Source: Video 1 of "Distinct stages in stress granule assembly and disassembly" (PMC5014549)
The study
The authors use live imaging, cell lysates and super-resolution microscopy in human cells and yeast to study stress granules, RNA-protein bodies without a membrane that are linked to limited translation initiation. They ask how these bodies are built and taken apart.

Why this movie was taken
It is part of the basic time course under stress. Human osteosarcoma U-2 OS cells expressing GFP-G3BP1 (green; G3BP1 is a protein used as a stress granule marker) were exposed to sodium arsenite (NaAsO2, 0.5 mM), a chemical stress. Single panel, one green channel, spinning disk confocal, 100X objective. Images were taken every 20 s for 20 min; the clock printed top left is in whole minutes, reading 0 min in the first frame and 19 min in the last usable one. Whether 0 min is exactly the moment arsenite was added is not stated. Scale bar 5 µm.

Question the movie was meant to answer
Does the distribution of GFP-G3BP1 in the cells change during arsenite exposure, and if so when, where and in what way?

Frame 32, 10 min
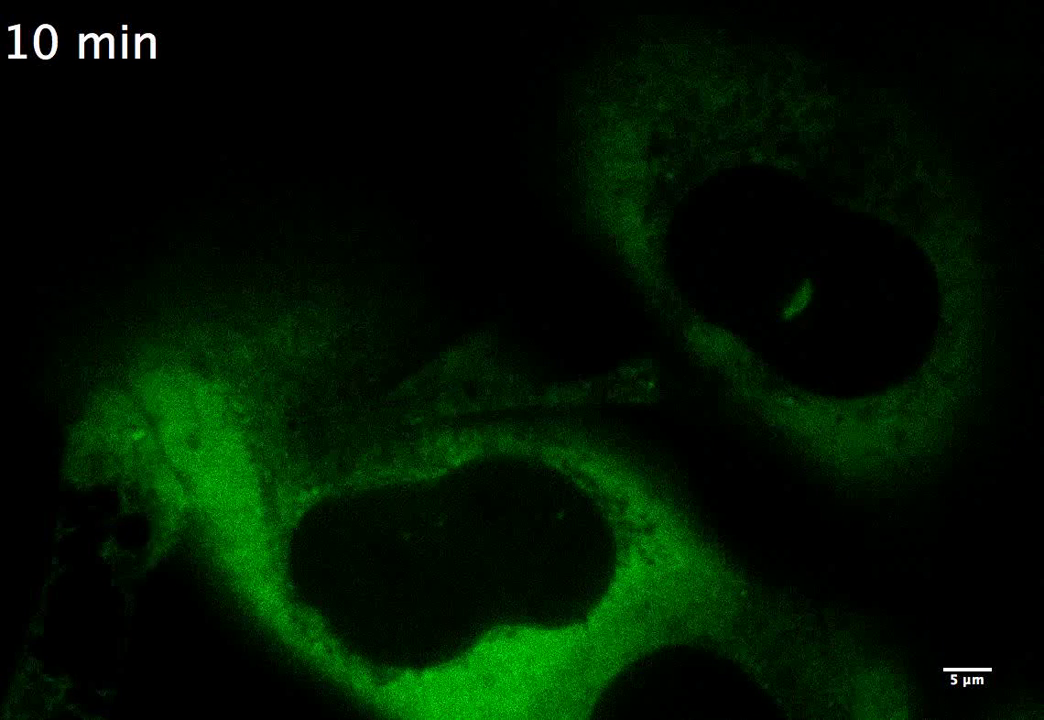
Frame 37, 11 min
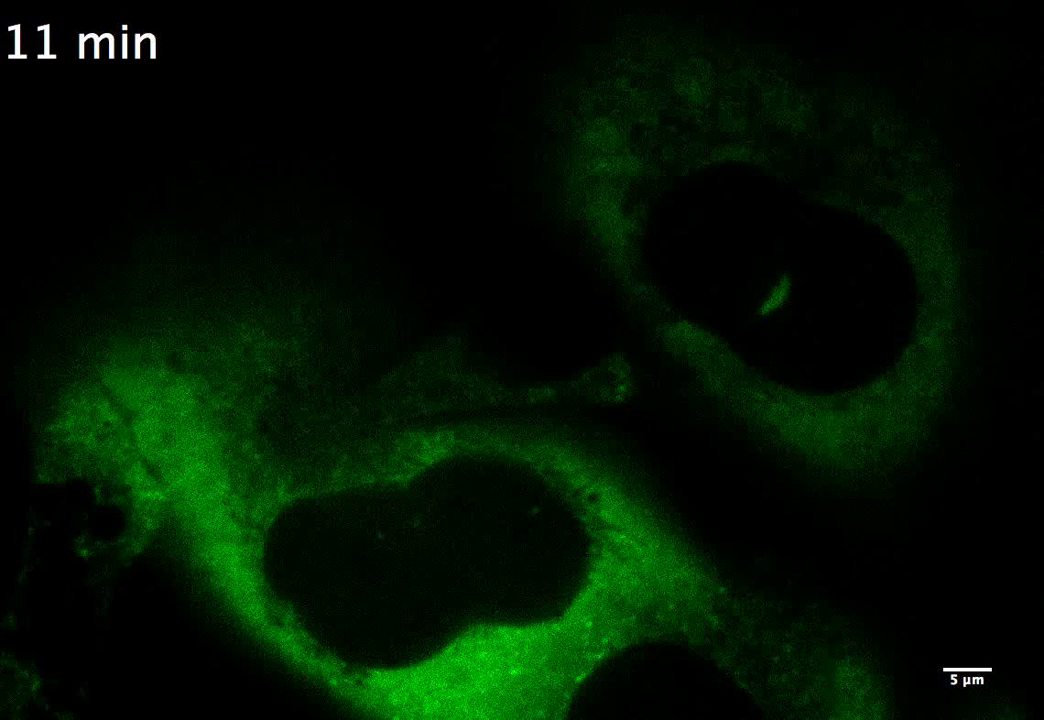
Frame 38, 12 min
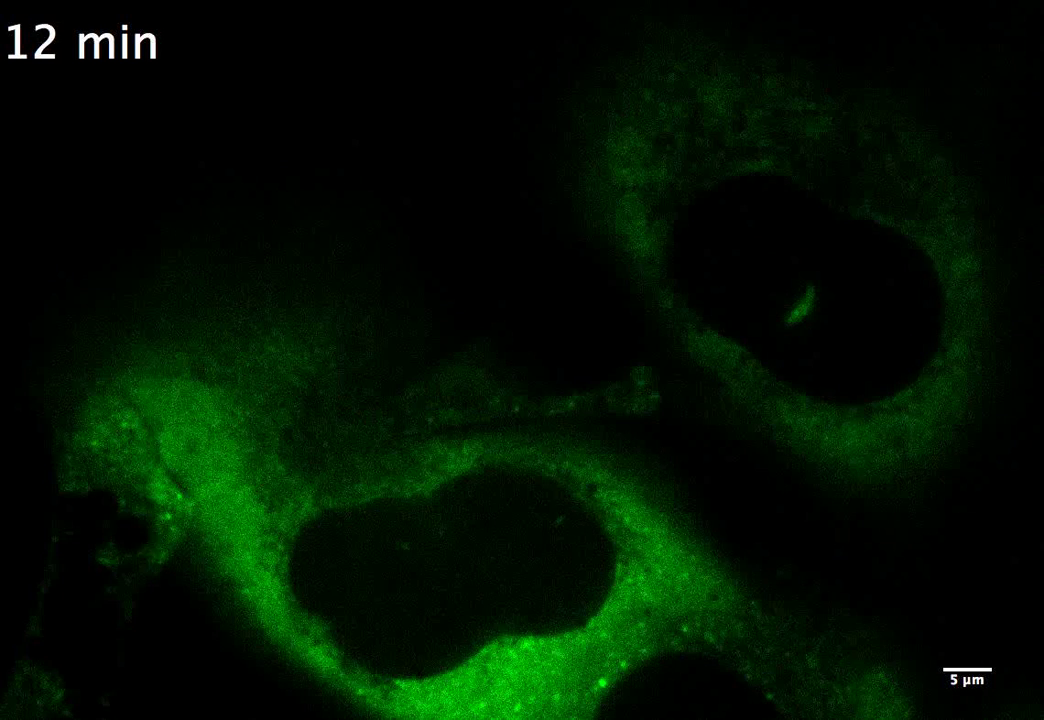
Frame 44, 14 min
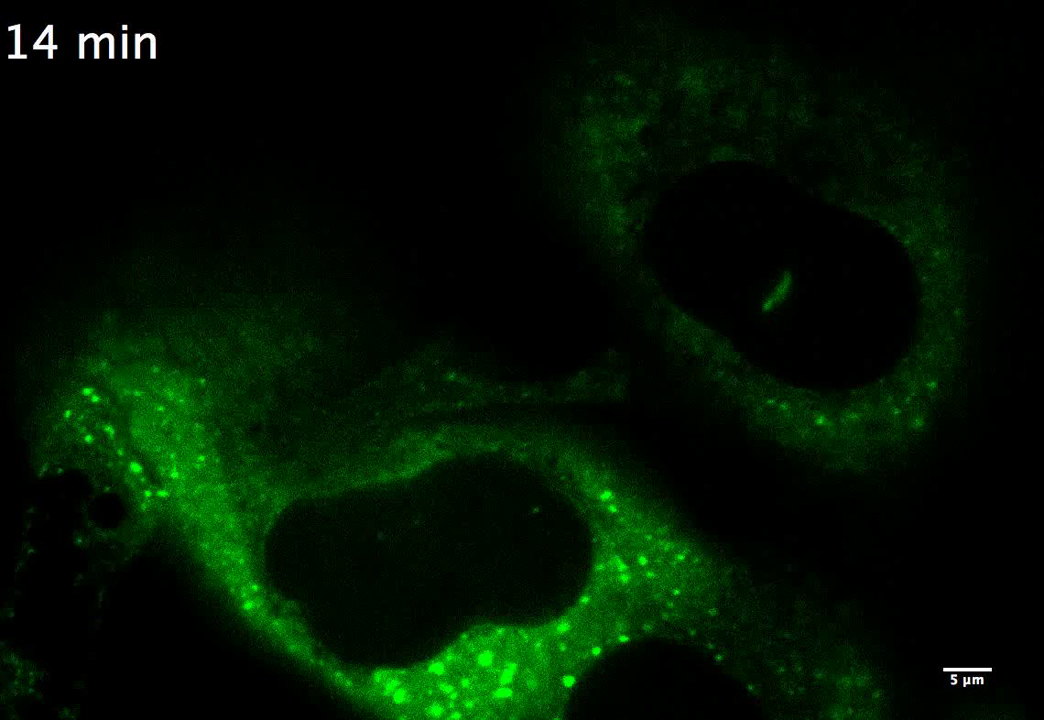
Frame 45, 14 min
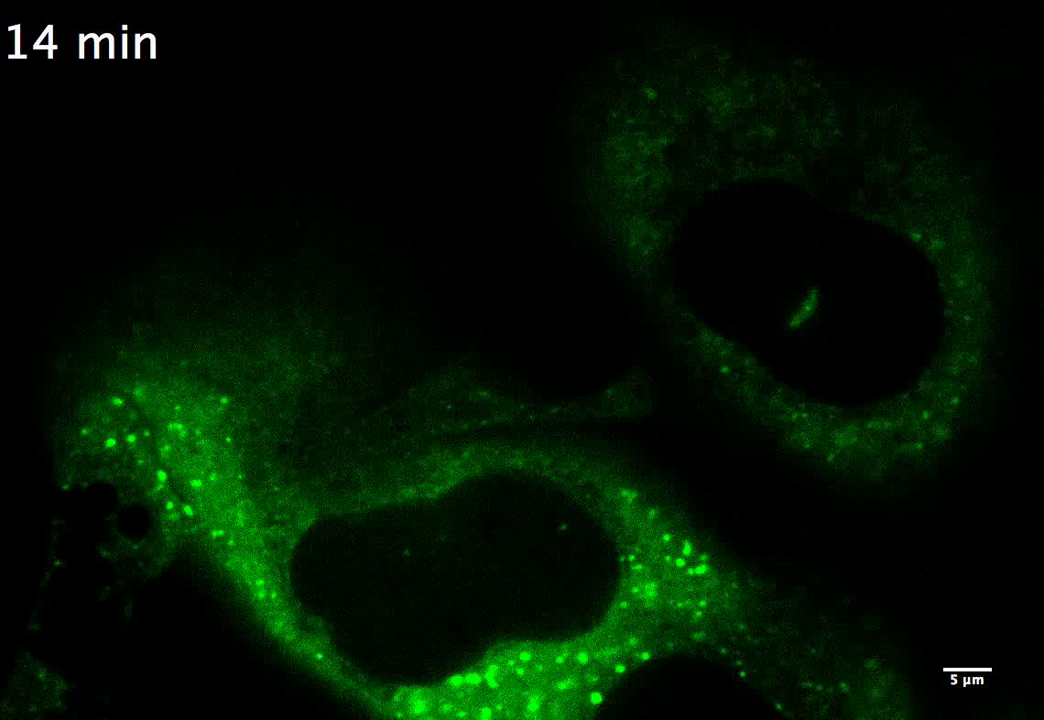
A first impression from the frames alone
Condensation crosses one cell in a regional order, not everywhere at once. Seen: lasting points first stand out on the dim far flank and beside the cell-free gap (frames 32-38). They then multiply in the dense cytoplasm and the flank facing the upper cell (frames 40-43). The arm, still nearly smooth at frame 40, becomes clearly dotted over about 40-60 s (frames 42-44), and the rim gets fine points only around frames 47-52. Onset therefore spreads over roughly 3-4 min around the nucleus. Known: small soluble proteins should even out across a cell in seconds to minutes, whereas large mRNPs move more slowly. Inference: a slow local variable such as mRNA release, mRNP mobility, organelle crowding or uneven eIF2alpha signalling may set a moving threshold. Reporter level is a poor explanation, because the bright arm follows the dimmer flank. With one cell and a changing plane, a true travelling front cannot be separated from a fixed patchwork of thresholds.

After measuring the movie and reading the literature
Stress granules become visible patchily within one cell
In one arsenite-stressed human cell, granules became visible about 80 seconds later in one part of the cytoplasm than in another of similar brightness, but roughly half or more of that delay could come from blur, there was no wave, and the claim that the dim edge came first depends on how a granule is counted.

When arsenite stops translation, G3BP1 gathers with idle mRNA into stress granules. The first reader saw this cross one cell in regional order over 3-4 minutes. The tests needed are equal visibility between regions, a consistent direction, and repetition. Repetition cannot be tested: neither of the paper's two other movies shows assembly. The other two tests went partly or wholly against the claim.

What is seen, in one cell: after drift correction, granules in the flank facing the upper cell reached half their plateau at frame 41, and in the equally bright lower arm at frame 45, about 80 s later, range 2.5-6 frames; other threshold rules gave 3-4 frames with lower bounds of 0-2. Dense cytoplasm and the gap edge were also early.

Visibility: the dim far flank looks first only by relative contrast; by grey level it is among the last, and its early faint spots would be invisible in the arm. Blurring the flank and lowering its contrast can delay it by the full four frames, although this leaves fewer spots than the real arm has; count-preserving blur gives about two. The arm-side nuclear edge is indeed broader from the start. Of 14 brightness-matched tile pairs only 2 differ by four frames or more, and I chose the flank/arm pair after seeing the movie. So the lag may be half artefact, or more.

Direction: from dense cytoplasm to arm tip the middle is latest and the tip earlier, and a plane explains 20-28% of timing. This is a patchwork, not a front. The late rim rests on 1-3 spots per frame.

The upper cell also has a spread, its brightest part being 3-5 frames ahead of its top, at low counts and with overlapping ranges. That fits local brightness or visibility as well as biology; so does the weak tendency for brighter tiles to be earlier. Against pure artefact, first granules are equally small in both regions, and the arm edge does not sharpen as they appear.

The causes offered (mRNA release, mRNP mobility, crowding, uneven eIF2alpha signalling) are untested. The paper gives whole-cell onset at 13-15 min; Fig 1B appears to show this cell only from 15 min, and I found no regional order in the passages and figures opened. The nearest paper opened already says granules start small and peripheral, then gather near the nucleus. What is left is a possible short lag in one cell. Many cells with fast z-stacks and an mRNA or translation reporter would decide it.

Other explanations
1. Detection bias alone, true onset nearly simultaneous: 0.35. For: blur and contrast loss can match the full 4 frames; detection limits differ about twofold; tail order changes with threshold. Against: full match costs too many spots (6-7 v 10).

2. Travelling front: 0.05. For: neighbouring tiles have similar times. Against: non-monotonic path, weak plane fit.

3. Reporter level as sole cause: 0.05. For: brighter tiles slightly earlier, brightest part of the upper cell earliest. Against: flank and lower arm match in brightness but differ in time.

4. Refocusing or stage movement: 0.05. For: x jumps and drifting edge sharpness. Against: steady arm signal, edge sharpness changes the wrong way.

5. Chance: a few nucleation events plus post hoc choice of regions; overlaps 1 and the patchwork, and one cell cannot remove it.

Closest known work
Nearest: PMC3216988 (opened by keyword): HeLa, arsenite/darinaparsin; says many small granules form throughout the cytoplasm and, citing the authors' earlier work, that they 'form initially in the cell periphery' and then coalesce near the nucleus along microtubules. Same: place-dependent early assembly. Differs: no regional onset clock. Left as new: only a possible 80 s lag between two brightness-matched regions in 1 cell.

PMC3132543 (opened by keyword): review, small foci, microtubule transport to the perinuclear region; no regional onset times seen.
PMC13596430 (opened by keyword): uneven particle diffusion in cytoplasm, constrained near granules; not onset.
PMC12511761 (opened by keyword): live onset scored per cell, not per region.
PMC5014549 (source, opened by keyword): whole-cell timing.

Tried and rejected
Travelling front. Granularity half-times as an onset clock, because later growth shifts them. Tail-first order. Refocusing into the arm. My first view that the upper cell was nearly synchronous: the bootstrap showed a 3-5 frame bottom-to-top spread at low counts. My first view that the matched pair excludes detection bias: the degradation test weakened it. Other movies are not assembly. Searches gave no regional onset map, but cover titles and abstracts only.

